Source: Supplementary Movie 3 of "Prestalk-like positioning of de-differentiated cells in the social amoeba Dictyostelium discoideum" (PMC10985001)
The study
Starving Dictyostelium cells gather and build fruiting bodies made of spores and stalk cells. The authors mechanically dissociate slugs, feed some of the cells bacteria for a few hours (refed), mix them with cells that were not refed (NF), let the mixture reaggregate on agar without nutrients, and follow where the cells go.

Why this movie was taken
It is the control, NF+NF: non-refed cells carrying fate markers mixed with non-refed cells without markers (AX4 background), filmed during fruiting body formation. Green is pspA-GFP (prespore marker), magenta is ecmAO-RFP (prestalk marker); they identify a cell's original type. Fluorescence is merged with bright field (grey), so unmarked cells show only in grey; white may be overlap of the two colours or bright-field light. One panel, one image every 3 min; the printed clock reads as h:min, 00:00 to 03:03. Its zero relative to plating is not stated. Scale bar 50 µm.

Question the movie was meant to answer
Where are cells of prespore and prestalk origin located as the cell mass changes shape, when no cells have been refed?

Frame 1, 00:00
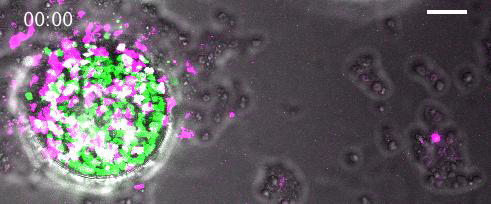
Starved Dictyostelium amoebae have reaggregated into a rounded mound roughly 170 µm across, a mixture of marked and unmarked cells that were dissociated from slugs and never refed. In normal development, cells gather by relaying cAMP pulses, then differentiate and sort: prestalk cells collect largely at the tip, which acts as an organizer, while prespore cells fill most of the rest. At culmination, tip cells enter a cellulose tube and die as vacuolated stalk, lifting the prespore mass, which becomes spores. Dissociation disrupts that arrangement, so this control asks whether cells of each origin return to their usual places when nutrition is equal. pspA-GFP and ecmAO-RFP serve here as records of former fate.

The mound has not yet sorted cleanly. Cells of both origins are interspersed throughout, though prestalk-origin cells are more frequent along one flank and prespore-origin cells along the opposite margin, perhaps an early bias. White patches cannot be taken as cells expressing both markers, since overlapping cells or bright-field light could produce them. No tip or stalk is evident. Scattered cells and small clumps remain outside; most are unmarked or faint, and the clearly labelled ones carry mainly the prestalk marker, so some cells have not joined the mound.

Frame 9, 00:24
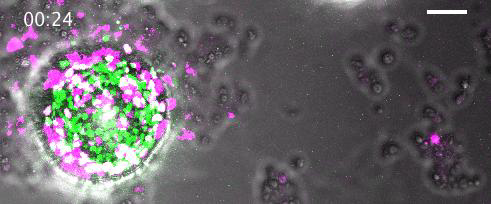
Cells inside the mound are exchanging neighbours gradually, and those of prestalk origin are becoming more concentrated at the edge. By 00:24 they form patches around much of the rim, some elongated along it, while many prespore-origin cells lie further in. Sorting is still partial, with both origins mixed in the interior. The prespore-rich margin noted at 00:00 has broken up, so that asymmetry was transient.

Much of the marker pattern survives from one image to the next, but most of it is lost over about 12 min, which fits cells crawling slowly past one another. In other mounds, cAMP waves guide prestalk cells toward the top (PMC6478855), and movement is often rotational. This mound shows no common rotation: successive patterns match best with almost no turn, so sorting here probably proceeds by local exchange, with differences in chemotaxis and adhesion separating the cell types. The peripheral prestalk cells may be en route to a future tip, but no tip is visible.

The labelled mass has also narrowed slightly, perhaps by compacting or rising, though a focus change could contribute. Outside, several prestalk-marked cells hardly move while unmarked cells shift locally, so these marked cells are not being recruited.

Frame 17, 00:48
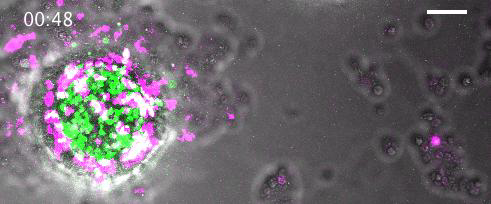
Sorting has advanced: prespore-origin cells now form larger continuous patches in the interior, and prestalk-origin cells occupy a broken ring around them. At 00:24 the two were intermixed in small groups; by 00:45 to 00:48 long arcs with prestalk signal follow the rim, and one band runs inward from the flank facing the open agar. Some prestalk-origin cells remain inside, so separation is incomplete.

The gradual coarsening fits cells repeatedly exchanging neighbours and staying longer beside their own type, probably through differences in adhesion and in motility toward cAMP. The arcs do not travel round the rim: the ring pattern stays in register from one image to the next, so they probably form where prestalk-origin cells collect and hold together, not from cells circulating along the edge. The inward band could be a stream converging on a future tip, but no tip has risen. The arcs and band contain much white, so their purity is uncertain.

The mound stays about the same width, arguing against strong ongoing compaction. Most prestalk-marked cells outside remain stranded, while nearby unmarked cells and clumps keep changing shape.

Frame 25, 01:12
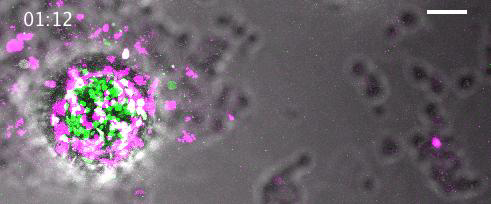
The mound is drawing in while its prestalk-origin cells close into a thicker, more continuous rim. The labelled mass narrows from about 150 to 130 µm, mostly after 00:57, and the large prespore-origin patches shrink to a smaller, looser core with dark gaps, probably unmarked AX4 cells or cells out of the focal plane. Compaction before the mound rises would fit, but surrounding cells blur over the same period, so a higher focal plane cutting a domed mound could account for part of the narrowing.

The inward band noted at 00:48 breaks up and joins the rim by about 01:03, so it was not a lasting stream toward a tip. A small cluster with prestalk signal persists near the centre; whether it marks a future tip is unclear, and no tip or stalk is visible.

Away from the mound, a small, largely unmarked clump extends a finger by 00:57 and keeps it, showing that its cells remain motile and cohesive. Most prestalk-marked outsiders stay put.

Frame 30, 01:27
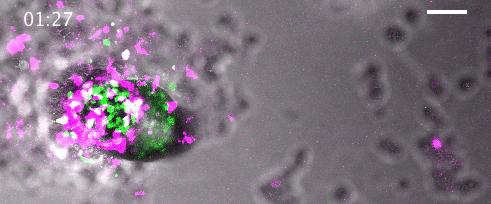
The mound has broken its round symmetry: from about 01:18 a smooth lobe bulges from the flank facing open agar, reaching roughly 50 µm beyond the old edge by 01:27. Cells in the mound are probably moving collectively into a rising finger that leans or topples outward, which would support the earlier idea that the mound was preparing to rise.

The lobe carries dim, diffuse pspA-GFP and very little ecmAO-RFP, so it contains prespore-origin cells, with unmarked cells likely filling much of the rest. Its blur suggests that it lies largely outside the focal plane. Stranded prestalk-marked cells beside the mound keep their places as the lobe reaches them, which fits it overhanging them.

Most prestalk-origin cells in focus remain in the original mound, and the rim on the lobe's side persists as a band between the two. The leading part therefore shows no prestalk-rich tip, though one could be out of focus. No stalk is visible.

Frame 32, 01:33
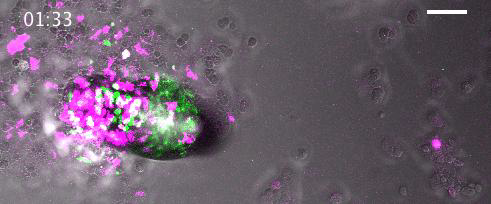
The mound is lengthening into a finger: its front advances about 35 to 40 µm in 6 min, apparently faster in the second half, while its rear edge hardly moves. Cells are therefore probably being fed forward from an anchored base, rather than the whole mass crawling like a slug.

The finger appears to overhang the agar. Surrounding cells at the substrate are now sharply focused, yet the finger stays diffuse, and the prestalk-marked patches seemingly inside it are stranded cells that kept their exact positions as it passed over them. They should not be counted as its members.

The pspA-GFP zone advances with the finger, so prespore-origin cells are moving outward, while most ecmAO-RFP signal remains at the base. A dark cap ahead carries little of either marker; it could be an out-of-focus tip, unmarked cells or shadow. The brightening white centre may be transmitted light focused by the finger. No stalk is visible.

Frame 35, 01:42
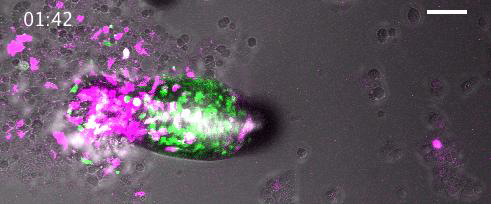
The finger keeps extending and now shows its first likely prestalk tip. Its front tapers to a cone as it advances about 65 µm in 9 min, a fairly steady 7 µm/min, while the rear edge stays nearly fixed, so cells are still flowing out of an anchored base.

Part of the ecmAO-RFP signal at the apex at 01:39 belongs to a stranded cell that the front is just reaching and that keeps its place afterwards. A second patch beside it does seem to belong to the finger: by 01:42 prestalk signal lies about 20 to 25 µm beyond the stranded cell, at the new apex. This weakens the earlier view that the leading part lacks prestalk cells: a few probably lie at the front, where a tip usually organizes movement through cAMP. Refracted light adds to the patch's paleness, so its size is uncertain.

Behind it, prespore-origin cells fill most of the finger and resolve into separate cells, probably because it has come closer to focus. Most prestalk-origin cells remain at the base, so the anterior–posterior pattern is incomplete. No stalk is visible.

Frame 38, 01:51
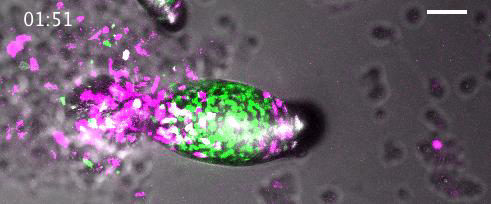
The finger now has a recognisable anterior–posterior pattern: prestalk-origin cells form a collar across its tapered front, prespore-origin cells pack the body behind, and more prestalk-origin cells trail at the base. The front patch seen at 01:42 is joined by separate ecmAO-RFP cells on both flanks by 01:48, and the collar travels with the tip. This strengthens the case for a prestalk tip, although the focal plane also moved up from the agar into the finger, so some cells may have been revealed rather than newly arrived. The white apex remains ambiguous.

The tip advances about 50 µm in 9 min, slowing modestly. The rear of the prespore body also moves forward while the base stays put, leaving a narrower neck rich in prestalk-origin cells. Those cells may be lagging, or may be rearguard or future basal-disc cells, as in normal slugs; marker origin alone cannot decide.

A neighbouring finger enters view, also with prestalk signal near its tip, so this organisation is probably not unique to one mound. No stalk is visible.

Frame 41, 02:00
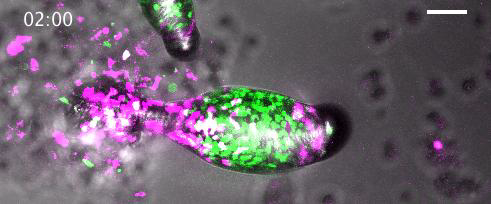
The finger is now moving forward as a whole body and drawing out a neck behind it. Its tip and the rear of its prespore zone each advance about 30 to 35 µm in 9 min, so the body keeps roughly its length and width while the neck lengthens. Advance has slowed to just under 4 µm/min.

The neck thins to about 40 µm, with prestalk-origin cells along its edges. Along its middle, a short, grainy column poor in either marker begins to show at 01:57 and is about 40 µm long by 02:00. It is probably the first visible stalk, although no tube or individual vacuolated cells can be resolved.

More prestalk-origin cells line the rear of the prespore body and move with it, while others stay at the base. In normal culmination one group of anterior-like cells supplies both the basal disc and the lower cup (PMC2726288), and this split would fit that, though stretching of lagging cells would look similar.

The front collar persists and travels with the tip, so it is not just a focus effect. The neighbouring finger advances at a similar pace, with prespore-origin cells behind its tip.

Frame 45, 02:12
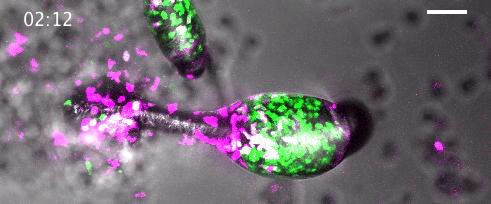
The aggregate has probably entered culmination, with its prespore mass climbing a newly formed stalk. The grainy column in the neck lengthens from about 40 to 90 µm by 02:12, running nearly straight from base to body. It is almost bare of marker from about 02:06, as the prestalk-origin cells that covered most of the neck at 02:00 clear away from it. Its texture suggests vacuolated cells, though I cannot resolve individual vacuoles or a cellulose tube. Its cells may be unmarked AX4, or may have lost fluorescence.

Prespore-origin cells advance about 50 µm at both the front and rear of their zone, but the visible tip advances only 25 to 30 µm. They therefore close up on the tip, and the prestalk-origin collar flattens into a thin, fainter band. The tip may also be turning upward, which would foreshorten it.

Prestalk-origin cells gather beneath the prespore mass and travel with it, resembling a lower cup, while others remain beside the stalk or at the base. This strengthens the rearguard interpretation over simple lagging. The neighbouring finger's tip advances similarly slowly.

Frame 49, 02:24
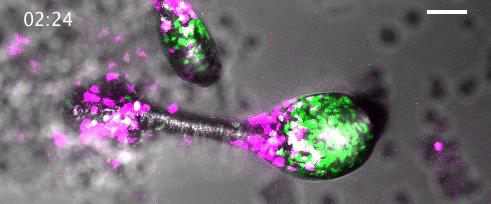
Culmination is continuing: the prespore mass climbs the stalk while rounding toward a spore head. The exposed stalk lengthens from about 90 to 130 µm and stays nearly straight. The rear of the prespore zone advances about 60 µm but its visible front only about 40 µm, so the zone shortens at nearly constant width. Tilting toward the viewer could add to this shortening.

Prestalk-origin cells that trailed along the neck draw up with the mass and pack into a dense cup beneath it, leaving the stalk almost bare. This coordinated ascent further supports a lower-cup identity. In normal culmination the lower cup helps support the spores, while the upper-cup cells above them provide the lifting force (PMC3107940), so the cup seen here need not be what raises the mass. Others remain at the base, probably contributing to a basal disc.

The front collar fades by about 02:18. Its cells may have left focus with the dark tip, or entered the stalk; its loss does not show they died. The neighbouring finger also reveals prestalk-origin cells behind its prespore zone, so this arrangement recurs.

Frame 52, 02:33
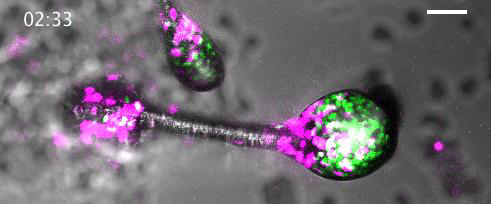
Culmination continues: the prespore mass climbs further and rounds into a nearly spherical head on its lengthening stalk. The exposed stalk grows from about 130 to 170 µm, slightly faster than before, while its base stays anchored. The rear of the prespore zone rises roughly 35 to 40 µm but its visible front only about 20 µm, so the zone keeps shortening; surface tension or tilting could both contribute.

The prestalk-origin cup ascends with it and reshapes into a funnel, gripping the stalk below and spreading up the sides of the head. It probably cradles the mass, as lower-cup cells do in normal development. Dark gaps above it may hold unmarked cells. Faint ecmAO-RFP signal on the stalk just below suggests a few trailing cells, or cells within it. White in the head may be focused light, so it does not show prestalk cells entering.

Basal prestalk-origin cells stay put. The neighbour now gathers prestalk-origin cells behind its prespore zone and thins at the rear, apparently following the same sequence later.

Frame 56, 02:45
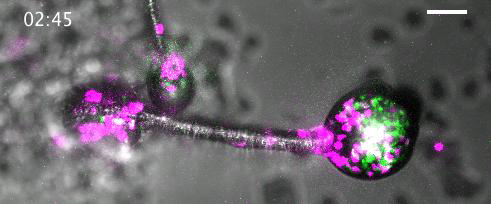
Culmination continues, but the ascent is slowing as the spore head becomes rounder and more distinct from its stalk. Over 12 min the underside of the head rises about 30 to 35 µm and its visible front about 25 to 30 µm, so the head's outline barely shortens. The pspA-GFP zone seen within it still shrinks, and about half its clearly marked area is lost, as prestalk-origin cells come into view along the lower sides. This is probably the head tilting or the focus shifting, not loss of prespore cells.

The prestalk-origin funnel tightens into a compact collar where stalk meets head, while other prestalk-origin cells line the head's lower sides. This fits a lower cup that both grips the stalk and supports the prespore mass. A few ecmAO-RFP patches stay fixed on or in the stalk as the collar moves on, so those cells are not climbing with it. A dark gap above the collar may hold unmarked cells; the white centre remains ambiguous.

The neighbour has also entered culmination: a thin, nearly bare stalk extends behind its head, with one prestalk-origin cell left on it. Its head swings sideways and contracts in outline, probably partly because it is tilting. Prestalk-origin cells at the main base remain there.

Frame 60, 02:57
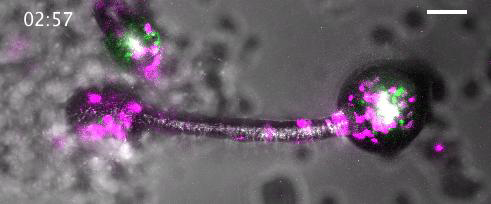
The main fruiting body keeps lengthening, but more slowly, and its head now swings sideways. The underside of the head advances only about 20 µm in 12 min, while the head shifts roughly 25 to 30 µm sideways, mostly after 02:51, and the formerly straight stalk bends near its top. The stalk probably flexes under the head's load, or grows in a new direction.

The prestalk-origin collar moves with the head, but one patch that adjoined it at 02:45 keeps its place along the stalk and is left behind. Lower-cup-like cells therefore do not all complete the climb. Fewer prespore-origin cells are visible, probably because the head is tilting or leaving focus; this does not show loss of pspA-GFP.

The neighbour's head foreshortens, then pivots until its tip points roughly back toward its own base, with prestalk-origin cells at the opposite end. A marked cell on its stalk hardly moves, so the head probably turns about its attachment. Basal prestalk-origin cells remain in place.

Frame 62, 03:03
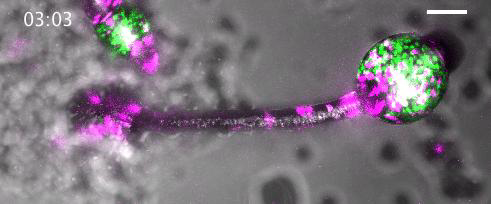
The main fruiting body is still culminating as filming ends, with prespore-origin cells packed throughout its spore head and prestalk-origin cells mainly in the supporting positions. The head comes into focus and many more pspA-GFP cells appear across it, confirming that their scarcity at 02:57 was a viewing effect, not loss of marker.

The head moves about 25 µm outward and 35 to 40 µm sideways in 6 min. The ecmAO-RFP patches on the stalk swing sideways too, yet keep their distance from the fixed base, so the stalk is bending along its upper half, probably under load. The collar meanwhile draws about 15 µm further beyond the patch it shed earlier, and another marked cell is left behind just below it. The head is therefore still climbing and the exposed stalk still lengthening near its top, though straightening into the focal plane could account for part of the gain.

Prestalk-origin cells form the collar and a cup beneath the head, and others remain at the base. Some seem scattered within the head, so separation may be incomplete. A dark lobe on its far side, faint in ecmAO-RFP, could be the tip or upper cup. The neighbour shows prestalk-origin cells on both sides of its prespore zone. Whether prespore-origin cells have become spores cannot be seen.

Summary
Dissociated, non-refed slug cells rebuilt a fruiting body by sorting, moving collectively and then making a stalk. At 00:00 cells of both origins were interspersed in a rounded mound. By 00:48–01:12 prestalk-origin cells formed a peripheral ring around larger prespore-origin patches, through gradual neighbour exchange without any detectable common rotation, probably driven by differences in adhesion and chemotaxis toward cAMP. From about 01:18 a finger grew from the anchored mound. By 01:51 it had a prestalk-origin collar near the tip, a prespore-origin body and prestalk-origin cells behind. A stalk-like grainy column first showed in the neck at 01:57–02:00 and was long and nearly marker-free by 02:06–02:12, probably of vacuolated cells. The prespore zone then climbed and rounded up, while trailing prestalk-origin cells gathered into a funnel beneath it (02:24–02:33), resembling a lower cup; others stayed at the base. Ascent slowed after 02:33 but had not stopped by 03:03, when the upper stalk had bent. A neighbouring structure followed a similar sequence later. Spore maturation could not be judged, and filming ended before clear completion.

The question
The movie answers the question largely, though only in part. Without refeeding, cells start mixed (00:00). Prestalk-origin cells then concentrate at the mound's rim (00:48–01:12), and at the finger's front and rear, with prespore-origin cells between (01:51). Finally, prespore-origin cells fill most of the head, while prestalk-origin cells occupy the collar, lower cup and base, with a few on the stalk (02:33, 03:03). These last positions match normal development, where lower cup and basal disc share an anterior-like origin and strongly express ecmA (PMC2726288). The tip and upper cup, whose cells normally lift the spores (PMC3107940), are unclear because that region is dark or out of focus. White areas, unmarked cells and a single focal plane leave sorting within the head uncertain. The refed effect needs the companion movies.

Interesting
First, the stalk shows little ecmAO-RFP, although prestalk cells normally build it. Unmarked AX4 cells may have supplied it, or marked cells may have lost fluorescence as they vacuolated and died. The scarcity is clear; its cause is not. A heritable constitutive label plus cellulose staining would separate these.

Second, some prestalk-origin patches stop on or in the stalk while the collar moves on (02:45–03:03), and at least one more is shed in the last minutes. They may adhere weakly to the cup, lose motility or already lie inside the tube. I am fairly sure they lag, but unsure why. Confocal tracking with a stalk-tube stain and a death dye would help.

Third, clearly marked cells that stay outside the mound are mainly of prestalk origin and hardly move, while unmarked neighbours remain motile (00:00–01:27). They could be damaged, less adhesive or poorly responsive to cAMP. In the refed companion (Supplementary Movie 4), marked cells left outside the mounds, in the area I could check, carry mainly pspA-GFP, so being left out is probably not a fixed property of prestalk-origin cells. Confidence is low, since labelling proportions and brightness are unknown and each condition is one field. Count them across replicates, then test viability, adhesion and chemotaxis.

